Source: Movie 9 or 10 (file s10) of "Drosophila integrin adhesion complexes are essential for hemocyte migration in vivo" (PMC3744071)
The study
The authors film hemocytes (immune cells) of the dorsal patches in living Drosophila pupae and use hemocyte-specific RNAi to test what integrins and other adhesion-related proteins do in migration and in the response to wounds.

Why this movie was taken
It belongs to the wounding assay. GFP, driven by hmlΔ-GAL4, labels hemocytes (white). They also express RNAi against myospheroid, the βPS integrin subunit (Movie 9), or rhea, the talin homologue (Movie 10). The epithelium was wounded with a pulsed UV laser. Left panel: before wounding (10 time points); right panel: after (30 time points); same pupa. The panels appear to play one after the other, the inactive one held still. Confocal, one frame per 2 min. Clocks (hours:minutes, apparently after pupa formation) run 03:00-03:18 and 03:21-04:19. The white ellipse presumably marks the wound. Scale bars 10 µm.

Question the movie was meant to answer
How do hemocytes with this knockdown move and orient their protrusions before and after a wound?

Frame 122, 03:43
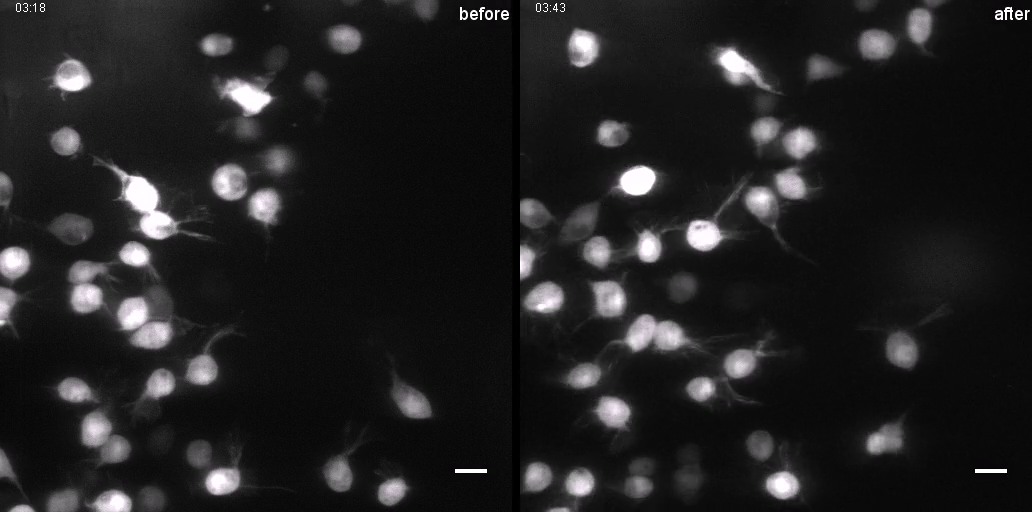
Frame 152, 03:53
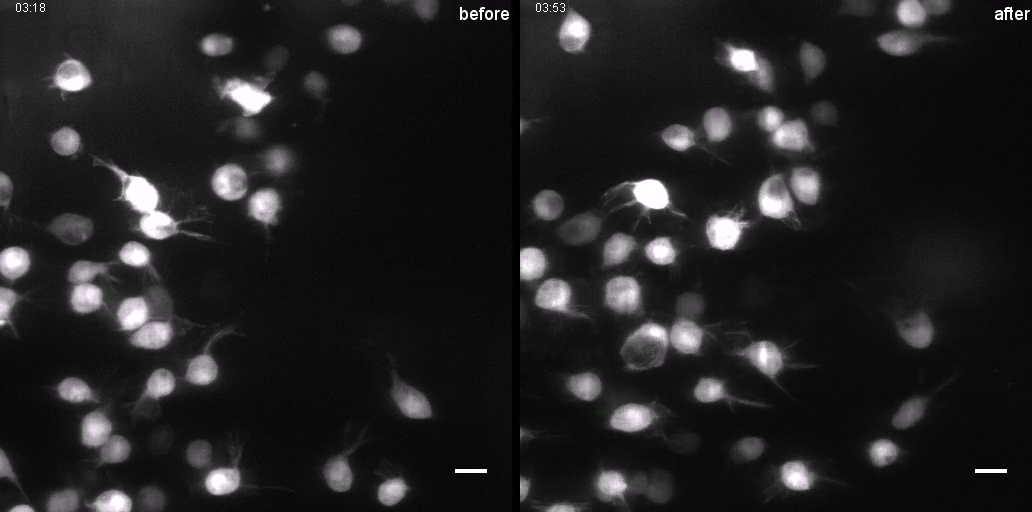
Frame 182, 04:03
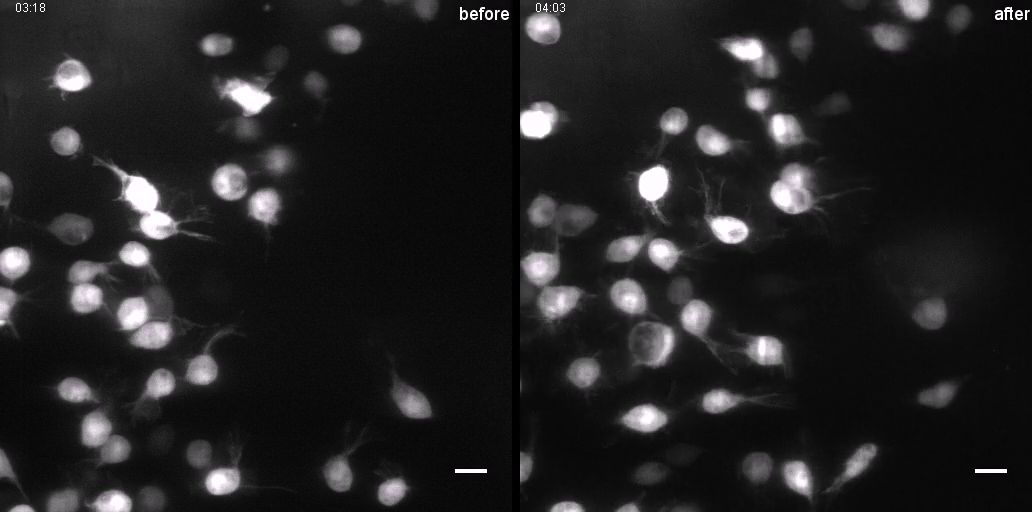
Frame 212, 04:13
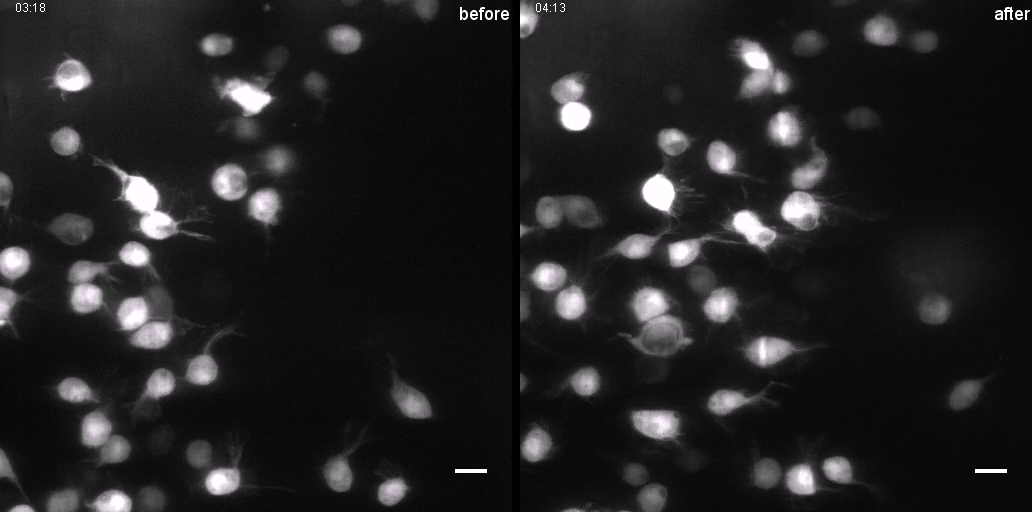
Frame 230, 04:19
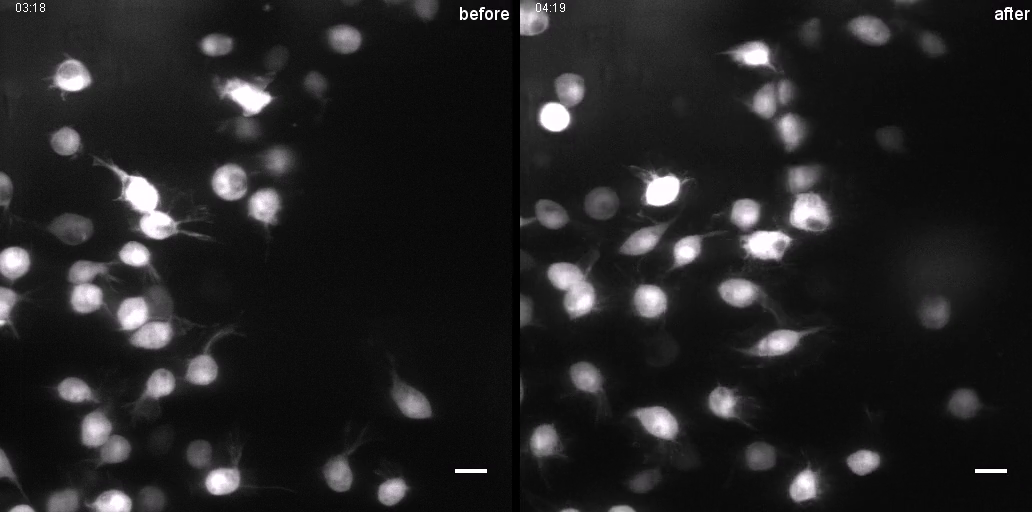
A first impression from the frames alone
A hemocyte forms a thin shell around a large dark body, which then becomes compact and round. Seen: a faint cup appears from about 03:41, surrounds an elongated dark body larger than a typical cell by 03:47, and becomes a rounded shell about 14 µm wide by 03:53. The dark interior remains to 04:13. Established: pupal hemocytes clear dying tissue, and fly phagocytosis can use the βν integrin. Inference: membrane wrapping around a very large target may not need full βPS function, and contraction of the shell could reshape the cargo. Swelling of a vacuole is less easily reconciled with the elongated cup coming first, but is not excluded.

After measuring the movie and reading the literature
Immune cell wraps a dark, cell-sized space
In one wounded fly pupa, one immune cell, probably with reduced integrin, closes a thin cup around a dark space about as big as itself that then becomes round; one cell in a wounded control pupa and one in a zyxin-knockdown pupa do something similar, so the behaviour is not special to the integrin knockdown.

Tests that would settle this (cargo label, z-stack, fluid dye, knockdown check) cannot be run on this file, so the contents, full closure and any integrin role are untested.

What is seen is one event in one pupa. At 03:41 one cell of a touching pair extends two faint sheets around a dark area. They form a long sleeve by 03:47, taper to a bright foot by 03:49, have a closed outline by 03:51 and become a round shell about 14 µm wide by eye at 03:53-03:55, with cytoplasm pushed into a crescent. The shell stays with one cell after its partner leaves, so a gap between cells is unlikely. The open cup comes first, so a swelling internal vacuole is unlikely.

I favour phagocytosis of an unlabelled object, about 70%. Several results go the other way. No object could be seen beforehand, and the interior brightens after rounding. Another hook-like cup in this movie vanished without a shell. A hole in a control cell disappeared between f135 and f141, and the zyxin cell's cavity is no longer clear by the end. A large gulp of fluid therefore remains possible, about 20%. Diameters measured automatically are too noisy to exclude shrinkage or show contraction.

The behaviour is not special to the knockdown: one control cell and one zyxin RNAi cell do similar things, in 2 of 5 other movies opened. File order, checked against the labelled panels of s5 and the projections of s2, makes this movie probably mys RNAi. One cell with unmeasured, perhaps partial, knockdown cannot show that wrapping does without βPS; it shows only that a cup closed in this pupa.

After the reader's window, the shell vanishes between 04:13 and 04:15: local signal falls 80%, then 89%, while the field is steady. Background did not rise locally and a halo appears once below. Detachment or loss of focus is somewhat likelier than rupture; neither is shown.

All three source figures and the supplement text were opened. They and the text passages read concern migration and polarization, not engulfment. The nearest paper opened, PMC7262594, shows embryonic macrophages forming 10 µm cups around UV-killed cells; pupal hemocytes are known to eat wound debris (PMC6101747) and muscle fragments later (PMC12393715). What is left is one unlabelled pupal example of a known kind, well resolved in time but of modest interest.

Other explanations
(1) Large fluid gulp or folded sheet closing around hemolymph: about 20%; for, no object seen and transient cups/holes elsewhere; against, the large round cavity remained visible by eye for 22 min. (2) Swelling internal vacuole: about 4%; against, open cup first. (3) Gap between two cells in projection: about 3%; against, the shell persists after the partner separates (f177-189). (4) The remainder, unspecified. Within the leading reading, a dim hemocyte, other blood cell or dead tissue cannot be told apart. Disappearance after f213: detachment or loss from focus versus rupture; I lean to the former (about 60:35) but no test decides it. A one-time blurred halo at f219 under another cell is ambiguous; background did not rise locally (16 to 16); faint residue may be the separate dim cell that lay just below before.

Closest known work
Nearest, opened: PMC7262594 (passages): embryonic Drosophila macrophages enclose UV-killed epithelial cells in one or two large lamellipodial cups, about 10 µm, nearly cell-body size. Same: hemocyte, large sheet-like cup, UV killing. Different: embryo, labelled corpses, SCAR/Arp2/3 mutants; what is left here is one pupal example, unlabelled contents, probable mys RNAi, away from the wound. Opened: PMC6101747: pupal hemocytes take up necrotic debris at wounds; states that phagocytosis of developmental apoptotic corpses had not yet been observed in pupal models. PMC12393715: pupal hemocytes engulf and carry muscle fragments, imaged 24-40 h. PMC3863427: vacuolated hemocytes at 24 h with phagocytosis of larval tissue. PMC4855724: dorsal external muscles break down near 12 h, so muscle is unlikely, not excluded, at 3-4 h. Not opened, abstracts in search only: PMC7203660, PMC4728319, PMC11542918, PMC6113741.

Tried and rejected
Ring detector: first version printed nothing; second flagged mainly gaps between clustered cells and missed the cup at f129-141; its printed list for this movie stops there, so later shells cannot be scored and no counts are used. Sudden-loss detector missed the known f213-219 loss and flagged two moving cells, so its otherwise empty result says nothing about rarity. Pre-existing dark body: not found. Local rise in background at the loss: not found, which weighs mildly against lysis, but 2 min sampling could miss it. Automatic shell diameters: too noisy to test shrinkage or contraction.

